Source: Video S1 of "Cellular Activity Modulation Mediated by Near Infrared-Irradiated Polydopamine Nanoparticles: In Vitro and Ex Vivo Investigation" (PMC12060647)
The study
The authors load cultured neuron-like cells and muscle cells with polydopamine nanoparticles, which convert NIR light into heat, irradiate single cells with a laser, and test whether this affects cell activity.

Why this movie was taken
It belongs to the tests on myotubes differentiated from the mouse C2C12 line, incubated with 100 µg/mL nanoparticles. Red is the cytoplasm (CellTracker Orange), green is the nanoparticles (labelled with DiO), and blue is the nuclei (Hoechst). It is a single-panel confocal time-lapse (60x objective); the medium in these experiments was kept at 37 °C. The protocol described is an 808 nm laser, 28.5 mW, 10 µm spot, 10 s on and 10 s off, repeated five times. The exact pulse times and spot position in this clip are not given. A myosin inhibitor, blebbistatin, was used in separate control recordings; none is mentioned for this clip. Frame interval and scale are not stated.

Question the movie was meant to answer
Does the myotube, or any part of it, change in shape or position during the recording, and if so where, when, and does any change persist?

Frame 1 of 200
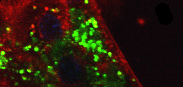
The cell is a C2C12 myotube, a muscle fibre formed by fusion of myoblasts, so several nuclei share one cytoplasm packed with actin and myosin. Normally, depolarisation releases Ca2+ from the sarcoplasmic reticulum, Ca2+ frees actin sites through troponin and tropomyosin, and myosin pulls using ATP. In other work, brief local heating has also shortened C2C12 myotubes without a detectable Ca2+ rise, probably by shifting thin filaments toward their active state. Here the polydopamine particles inside the cell are the heaters, and the experiment asks whether NIR light on them makes the myotube pull, and whether it then relaxes.

The myotube looks intact and well loaded. CellTracker is retained up to a smooth, straight margin without blebs, which suggests a sealed membrane and an edge under tension. Two faint Hoechst-stained nuclei fit a fused cell, though one frame cannot exclude neighbouring cells in contact. DiO-labelled particles form discrete clusters in the cytoplasm and spare the nuclei, as expected for endosomes and lysosomes. The densest group lies between the nuclei and the free margin, so heating could be strongest there if the laser hits it. The isolated CellTracker-positive body beyond the margin is probably a cell fragment or an out-of-plane process. A single frame cannot show contraction; this is the reference shape.

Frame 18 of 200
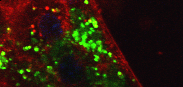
The myotube stays mechanically quiet over this interval. Its free margin holds the same line, both nuclei keep their positions, and the dense DiO-labelled group keeps its pattern, so actomyosin is producing no net shortening here. Any tension along the edge is probably balanced by adhesion to the substrate. With no pulse timing available, this could be a pre-irradiation baseline or a lack of response to heating.

Only a few small CellTracker-rich and particle-bearing puncta near the upper nucleus and around the dense group shift slightly. Such small, uncoordinated shifts fit jostling or short-range transport of endosomes and lysosomes; a contraction would carry neighbouring organelles together.

The body outside the cell sharpens, then blurs and fades while the myotube stays in focus, and another small speck appears in the medium. This favours loose, dye-containing fragments bobbing through the focal plane over the out-of-plane process I suggested earlier, and is not evidence of myotube activity.

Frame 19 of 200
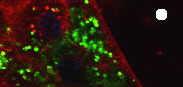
The myotube has probably just entered its first NIR pulse, and it deforms at once. A solid marker appears abruptly over the cell-free medium, most likely the authors' "laser on" sign rather than emitted light or the heated spot. If so, the earlier quiet stretch was a pre-irradiation baseline, not a failure to respond.

Within this one frame step the dense DiO-labelled group spreads: clusters at its upper end jump up and toward the free margin by about 5% of the upper nucleus's width, those at its lower end shift down and outward by about half as much, and the adjoining upper margin steps outward. Shortening here would draw these vesicles together, so the region is being stretched or swelling. Probably warmed cytoplasm gives way and its tense surroundings pull it outward; an optical shift from the warmed medium could add to so fast a step.

The same area also dims, by about a quarter in both DiO and CellTracker, while Hoechst in the upper nucleus holds and far-side particles lose only a few percent. Two dyes fading together fits heat-reduced emission centred on the polydopamine better than vesicles slipping out of focus.

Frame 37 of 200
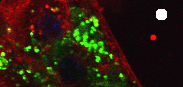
The myotube spreads outward around the dense DiO-labelled group during the first presumed pulse instead of shortening toward it. The group's upper end moves up and outward, its lower end down and outward, and vesicles below it follow, so its area grows by roughly 15%, mostly along the margin. The upper margin bulges out by nearly a tenth of the upper nucleus's width, while its lower end hardly moves. Over half of the spread is present in the first frame, and most of the rest takes about ten more. The nuclei are nudged slightly away, and far-side particles begin edging toward the lower end of the cell.

Heated skeletal myofibrils shorten [PMC10591409], so direct thermal contraction of this patch does not fit. Probably the warmed cytoplasm loses tension or softens and the surrounding cell pulls it out; swelling, or shortening beyond the field, could look similar.

The group stays dim until frame 36 and recovers in a single step at frame 37, when the margin also starts inward, although the marker is still present. The pulse has therefore probably just ended, with the overlay about a frame late. Retained CellTracker and the absence of blebs argue against gross membrane damage.

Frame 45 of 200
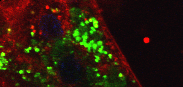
The myotube has probably entered its first laser-off period and draws back in. The upper margin loses most of its outward bulge, and the dense DiO-labelled group closes up, its upper end moving down and inward and its lower end inward. The first part of this return is a quick step at the optical recovery; the rest decays over several frames, as a stretched, viscous cell would when tension or stiffness returns on cooling. The upper nucleus eases back slightly. So the first pulse caused a real, largely reversible deformation, outward under heat and inward after it.

The presumed laser-on marker disappears just after frame 37, having lasted about 19 frames. If that is one 10 s pulse, frames are roughly 0.5 s apart and 200 frames would hold about five on-off cycles, which supports reading the marker as laser timing.

The group stays bright and crisp, so its dimming was reversible and the vesicles were not dispersed or lost. The loose fragments in the medium keep drifting through focus, independently of the cell.

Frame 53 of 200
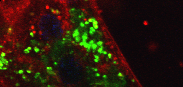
The myotube finishes its return slowly through what is probably the rest of the first laser-off period. The upper margin creeps the last small distance back to its starting line, and the lower part of the dense DiO-labelled group eases inward, so mechanical recovery lags well behind the instant recovery of brightness. That lag fits a viscoelastic cell rather than lingering heat.

The recovery is not complete everywhere. The group remains roughly 5% longer along the margin than before the pulse, its upper clusters still slightly higher and its lower ones lower. Heating has probably let cytoskeletal links slip or rearrange, leaving a small lasting stretch. Cytoplasm on the far side of the nuclei also keeps drifting slightly toward the lower end of the cell, a movement absent before the pulse.

The DiO signal stays stable without the laser, which makes the earlier dimming look tied to irradiation. Outside the cell, one CellTracker-bearing fragment blurs away as another sharpens into focus; they are probably loose and say nothing about contractility. If on and off periods are equal, the next pulse should begin within a few frames.

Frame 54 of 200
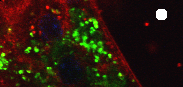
The myotube has probably just entered its second NIR pulse, since the presumed laser-on marker returns after about 16 frames without it. That roughly fits alternating on and off periods, though the first marker lasted about 19 frames, so its timing is only approximate.

Within this single frame step the dense DiO-labelled group beside the margin dims by nearly a fifth, and CellTracker around it dims by a similar amount, while particles on the far side of the nuclei barely change. The same local response at a second onset strengthens the link to irradiation and makes a chance focus drift unlikely. In other cells, laser heat pulses change the temperature within 100 ms and quench a fluorescent reporter reversibly [PMC9371657], so heat-reduced emission could appear this fast.

The upper end of the group and the adjoining margin move outward by a very small step, about 1% of the upper nucleus's width and less than at the first onset; the nuclei show no clear shift. There is no shortening. If the first response repeats, the group should now spread outward over several frames.

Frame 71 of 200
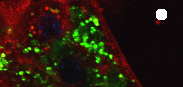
The myotube spreads outward again during most of its second presumed pulse. The upper end of the dense DiO-labelled group moves up and outward, its lower end and the vesicles below move down and outward, and the upper margin bulges by about 5% of the upper nucleus's width, with its lower end nearly fixed. The group's area grows by roughly 9%, bringing it close to its size at the end of the first pulse. Most of this happens in the first third of the interval and then levels off, as it would if a softened or less tense patch settled into a new force balance with its surroundings.

A repeat in the same place and direction makes chance movement unlikely and ties the deformation to irradiation. The region lengthens under the laser, so it shows no heat-evoked shortening; contraction elsewhere in the myotube cannot be excluded.

The group stays dim to the last frame, with the marker still present, so heating has probably not yet stopped. Cytoplasm on the far side of the nuclei slides a little farther toward the lower end of the cell, and a few particles beside the upper nucleus shift individually, more like vesicle transport or jostling.

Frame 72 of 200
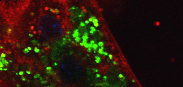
The myotube has probably just left its second NIR pulse, since the presumed laser-on marker disappears after about 18 frames, close to the first pulse's 19.

In this single step the dense DiO-labelled group beside the margin brightens and fills in, while particles on the far side of the nuclei barely change. This reverses the onset change, so the group has now responded locally and reversibly to two pulses. Rapid cooling probably restores DiO emission.

The shape starts to reverse in the same frame. Clusters at the upper end of the group move down and inward, and the upper margin steps inward by 2 to 3% of the upper nucleus's width, while the lower clusters shift less. So the region begins to regain tension or stiffness as soon as it cools. After the first pulse, such a step was followed by a slower return over several frames; the same should follow now if the deformation tracks heating.

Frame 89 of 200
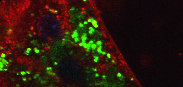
The myotube pulls inward through the second presumed off period, and this time goes past its starting shape. The movement begins as the marker disappears, fast at first and then as a steady creep: the upper end of the dense DiO-labelled group moves down and inward, its lower end inward and up, and the free margin follows until it bows inward by 3 to 4% of the upper nucleus's width, with its lower end nearly fixed. The lower nucleus shifts slightly inward and the upper one slightly down, while far-side vesicles edge the opposite way. That convergence argues against stage drift, and the group stays bright and in focus.

The first part repeats the return seen after the first pulse and fits release of heat-induced stretch. The overshoot needs more than elastic recovery. Probably myosin is now pulling harder against the adhesions than before irradiation, perhaps with Ca2+ released on cooling; yielding adhesions could also contribute. The creep outlasts any cooling, so direct thermal activation of thin filaments explains it poorly, though a slow spontaneous contraction beneath the laser cycle remains possible.

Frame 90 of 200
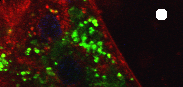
The myotube has probably just entered its third NIR pulse, still carrying most of the inward shift it built up during the off period. The presumed laser-on marker returns after about 18 frames without it, close to the length of the pulses themselves.

In this single step the dense DiO-labelled group beside the margin again looks dimmer and its clusters smaller, while far-side particles keep almost all their brightness. A third onset with the same local response makes coincidence unlikely, and fast local heating that lowers DiO emission remains the simplest explanation.

The shape answers in the same frame. The upper end of the group moves up and outward, its lower end down and outward, and the upper margin steps out by 2 to 3% of the upper nucleus's width. So the warmed patch starts to give way at once, against the inward pull, rather than shortening. If it follows the first two pulses, this spread should continue for several frames and then level off.

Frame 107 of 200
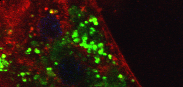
The myotube spreads outward during the third presumed pulse, as in the first two, and so gives back part of its inward shift. The dense DiO-labelled group grows by roughly 9% in area: its lower end and the vesicles below creep outward and down, and its upper end moves up and outward. The upper margin returns to about its original line, but the lower half stays bowed inward, so recovery is uneven. The nuclei move less, and far-side particles again slide slightly toward the lower end of the cell.

Three pulses with the same outward response make coincidence unlikely. Probably warming lowers tension in this patch, through faster cross-bridge detachment, Ca2+ reuptake or softer cytoskeletal links, and the stretched surroundings pull it out.

In the last frame the marker is gone, but only the lower part of the group has brightened; the upper part, probably scanned earlier, is still dim. The laser apparently stopped partway through that scan, and emission recovered within a small fraction of a frame, which fits loss of heat far better than slow vertical movement. The CellTracker-rich puncta above the upper nucleus shift individually, more like vesicle transport.

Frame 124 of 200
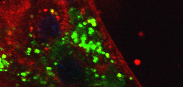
The myotube pulls inward again in the third presumed off period. Vesicles along the lower part of the dense DiO-labelled group and nearer the free margin creep inward together, the group's upper end moves inward and down, and the margin follows, ending about 6% of the upper nucleus's width inside its original line while its lower end stays fixed. The nuclei and most far-side particles move much less, so this is local deformation. Movement starts as brightness recovers, then slows.

All three off periods have now brought inward movement and all three pulses outward movement, which ties the deformation to the laser cycle. The inward end point has also deepened each time, so a growing pull underlies the reversible part. Probably myosin pull builds after heating stops; in HeLa cells Ca2+ bursts can follow recooling, and warming is thought to speed Ca2+ reuptake [PMC9371657]. Ca2+ is not measured here. Viscoelastic recovery could explain the return, but less easily the increasing overshoot.

Two CellTracker-bearing bodies appear in the medium, probably loose fragments; the DiO group remains bright, giving no sign of a fourth pulse yet.

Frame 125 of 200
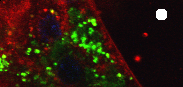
The myotube has probably just entered its fourth NIR pulse while still holding the inward shift from the off period. The presumed laser-on marker returns after roughly 18 frames without it, in keeping with the earlier cycle.

In this one step the dense DiO-labelled group beside the margin again dims and its clusters look smaller, while particles on the far side of the nuclei keep their brightness. That fits the polydopamine here warming almost at once and lowering DiO emission, now for a fourth time. The upper clusters and the upper margin move outward only about 1% of the upper nucleus's width, so there is no twitch and almost all of the pull built up earlier is still held. If the deformation really follows the laser cycle, the vesicles and margin should spread outward during this pulse, as in the first three; if they stay put, that link weakens.

The two CellTracker-bearing fragments in the medium move in different directions, which fits independent drifting.

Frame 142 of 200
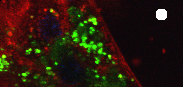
The myotube gives back much of its inward shift during the fourth presumed pulse, as predicted if the deformation follows the laser cycle. DiO-labelled vesicles at the lower end of the dense group, and those nearer the free margin, creep outward and down together, while the group's upper end moves up and outward, so the region lengthens and its area grows by about 7%. Most of this happens in the first third of the interval and then slows. The upper margin moves out by about 6% of the upper nucleus's width, back nearly to its original line, while its middle recovers only partly and its lower end hardly moves. The nuclei and most far-side particles move less.

A fourth outward response under the laser makes coincidence very unlikely, although the spread is smaller than in the first pulse. Local heating probably lowers tension here, through faster Ca2+ reuptake or softer cytoskeletal links, and the stretched surroundings then pull it out. Shortening elsewhere in the myotube, outside the field, could also draw these vesicles outward. Neither Ca2+ nor force is measured. With the marker still present, a renewed inward pull after it disappears is the next test.

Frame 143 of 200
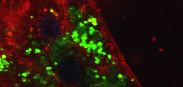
The myotube has probably just left its fourth NIR pulse, since the presumed laser-on marker disappears after about 18 frames. The inward return starts in this very frame, but only as a small step: the upper and lower clusters of the dense DiO-labelled group move slightly toward each other, and the upper margin shifts inward by about 2% of the upper nucleus's width. Most of the outward stretch left by the pulse is still present.

The dense group looks fuller and brighter again, while particles on the far side of the nuclei barely change. This fourth local recovery fits heat leaving the polydopamine almost at once and DiO emission returning. The optical change is complete in one frame while the shape has only begun to follow, so brightness probably reports temperature and shape reports the slower mechanics of the cell.

If cooling lets tension rebuild, through myosin activity or stiffening cytoskeletal links, the lower vesicles and margin should creep inward over the next frames, as in the earlier off periods.

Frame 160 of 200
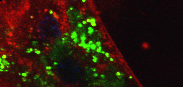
The myotube pulls inward again in its fourth presumed off period, as predicted if tension rebuilds after heating stops. Vesicles at the lower end of the dense DiO-labelled group, and those between it and the free margin, move inward and up together. The upper end edges down and inward, and a vesicle enters from above, so the region shortens. The margin bows inward again while its lower end stays nearly fixed. The nuclei shift by about a third as much as the lower vesicles, and most far-side particles barely move, which argues against stage drift.

The upper margin moves fastest at first and then slows, while the lower vesicles keep creeping steadily to the end. A fourth inward phase, all in off periods, makes purely spontaneous contraction unlikely. The pace is far slower than a muscle twitch and outlasts cooling, so rebuilding myosin force, perhaps helped by Ca2+ release on recooling, or viscoelastic recovery of the cytoskeleton could explain it. Without Ca2+ measurements or blebbistatin, these cannot be separated here. A fifth pulse should be close; another outward return would strengthen the link.

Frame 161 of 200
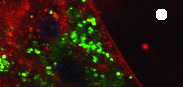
The myotube has probably just entered its fifth NIR pulse, the last if this clip follows the described protocol, and it still holds most of the inward shift from the off period. The presumed laser-on marker returns after about 18 frames without it.

In this single step the dense DiO-labelled group beside the margin dims and its clusters shrink, while particles on the far side of the nuclei keep their brightness. This fifth matching onset fits rapid local warming that lowers DiO emission. The drop, nearly a fifth, equals that of the second to fourth pulses, though the first was somewhat deeper, so the polydopamine keeps heating well and the vesicles are not dispersed.

The upper end of the group and the upper margin step outward by about 2% of the upper nucleus's width and the lower clusters by less, so the region starts to yield at once and does not twitch. If warming lowers tension, the lower vesicles should now creep outward over several frames, as in the earlier pulses.

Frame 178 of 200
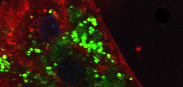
The myotube spreads outward again during the fifth presumed pulse, as it has in every pulse. Vesicles at the lower end of the dense DiO-labelled group, and those between it and the free margin, creep outward and down together, mostly in the first half of the pulse before slowing to near rest. The upper end moves up and outward and the vesicle above the group moves back out, so the region lengthens. The upper margin moves out by about 4% of the upper nucleus's width but stays inside its original line, and both nuclei shift slightly away from the group. The area gain, about 5%, is the smallest so far, so the inward pull is being released less completely.

This fast-then-slow return fits a stretched cytoskeleton and its surroundings settling to a new force balance after warming lowers local tension, perhaps through less Ca2+ or softer actin-myosin links. Heat-driven shortening elsewhere in the myotube, pulling this region outward, remains possible.

In the last frame the marker has gone, and most of the dense group is bright again while its uppermost clusters are still dim, as if the laser stopped partway through that scan. One more inward pull should follow if the pattern holds.

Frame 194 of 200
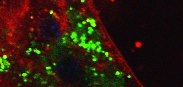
The myotube pulls inward again after the fifth presumed pulse, as predicted. DiO-labelled vesicles at the lower end of the dense group, and those between it and the free margin, creep inward and up together, while the upper end edges down and inward and a vesicle again enters above it. The margin bows inward, its upper half ending nearly a tenth of the upper nucleus's width inside its original line, farther than in any earlier off period, with its lower end nearly fixed. The nuclei move less and most far-side particles barely, so this remains local shortening.

The pull starts within a frame of the optical recovery and continues steadily, a fifth inward phase in an off period, which makes purely spontaneous contraction unlikely. Tension probably rebuilds on cooling, through myosin or stiffening cytoskeletal links, and the repeated overshoot suggests that the resting pull has risen; Ca2+ and force are unmeasured. The shape change is still present near the end of the clip, so whether it would relax without another pulse stays open. Loose CellTracker-bearing fragments meet and part independently in the medium.

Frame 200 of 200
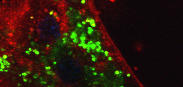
The myotube is still pulling inward when the recording ends. DiO-labelled vesicles at the lower end of the dense group, and those near the free margin below it, keep creeping inward and up in small, steady steps. The vesicle above the group edges down and the margin stays bowed, while the nuclei and far-side particles move less.

A sixth pulse would have been due around frame 197, but no marker returns, fitting a five-pulse protocol. Without it, the inward pull simply continues, as expected if the outward movements need heating, though three or four frames past that point is a short test.

Overall, this region deforms locally from the first pulse onward: outward during each of the five pulses and inward after each. The first outward spread was the largest, and from the second off period the inward return overshot the starting shape, mostly by more each time. Warming probably lowers tension, and myosin pull or cytoskeletal stiffening restores and then raises it. The last shortening persists to the end, the dense group is still a few percent longer along the margin than at the start, and far-side cytoplasm has slid toward the lower end of the cell without returning. Whether any of this would later relax, and whether it needs myosin, this clip cannot show.

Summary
The myotube is a fused muscle cell whose actin and myosin pull against its adhesions. DiO-labelled polydopamine particles, probably in endosomes and lysosomes, act as local heaters. A marker appears five times (about frames 19–37, 54–71, 90–106, 125–142 and 161–177), matching the five-pulse protocol, so I read it as laser-on; frames are then roughly 0.5 s apart. At each onset the dense particle group beside the free margin dims within one frame, as does the CellTracker around it, and both recover as fast at offset, probably because warming lowers dye emission.

The myotube is still before the first pulse and deforms in every pulse. The dense group spreads outward, by about 15% in area in the first pulse and about 9, 9, 7 and 5% in the next four, and the upper margin bulges out with it. Part of this is immediate; the rest takes several seconds. After each pulse the region draws back in, and from the second off period (72–89) it passes its starting shape. Warming probably lowers local tension, which myosin or stiffening cytoskeletal links then restore. The cell keeps CellTracker and forms no blebs, so gross damage is unlikely.

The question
Yes. The region between the nuclei and the free margin changes shape from the first pulse onward (frame 19). It moves outward during each pulse (18–36, 53–71, 89–106, 124–142, 160–177) and inward after each (37–53, 72–89, 107–124, 143–160, 178–200). The first outward bulge and the final inward bow of the upper margin each reach nearly a tenth of the upper nucleus's width. The nuclei shift less, and the lower end of the margin hardly moves.

Some change persists. By frame 53 the margin is back, but the dense group stays about 5% longer along it. By frame 200 the margin is bowed inward, and cytoplasm on the far side of the nuclei has slid toward the lower end of the cell by more than a tenth of a nuclear width without returning.

The movie answers where and when well. It does not show whether the last inward shift would relax, whether the whole myotube shortens, or whether myosin is involved. Pulse timing is inferred from the marker and the matching dimming, and no control accompanies this clip, so an effect of light without particles is not excluded.

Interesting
1. The heated region spreads during warming and pulls in afterwards, the reverse of isolated skeletal myofibrils, whose sarcomeres shorten while heated and lengthen afterwards [PMC10591409]. Loss of tension in the warmed patch, swelling, or shortening outside the field could each stretch it; recooling might release Ca2+ or let cross-links re-form. I am confident of the phase relation, which holds in all five cycles, but unsure of the cause. Wider-field imaging with a Ca2+ reporter, synchronised laser records and blebbistatin would separate these.

2. The outward spread shrinks from the first pulse to the fifth, while the inward position after each pulse generally deepens. Repeated heating may build up Ca2+ or remodel adhesions beneath a reversible cycle, and the lasting stretch of the group suggests slipped cytoskeletal links. I am fairly sure of the trend; a slow spontaneous contraction could contribute. Varying pulse number, with sham irradiation and adhesion markers, would test it.

3. DiO and CellTracker both dim by about a fifth to a third in the same patch at all five onsets, far-side signal falls only a few percent, and Hoechst in the upper nucleus does not dim. At two offsets recovery appears partway through a frame. This probably maps the heated spot, as laser heating also quenches a fluorescent reporter reversibly elsewhere [PMC9371657]. An independent temperature-sensitive dye would calibrate it, and Z-stacks would exclude vertical movement.

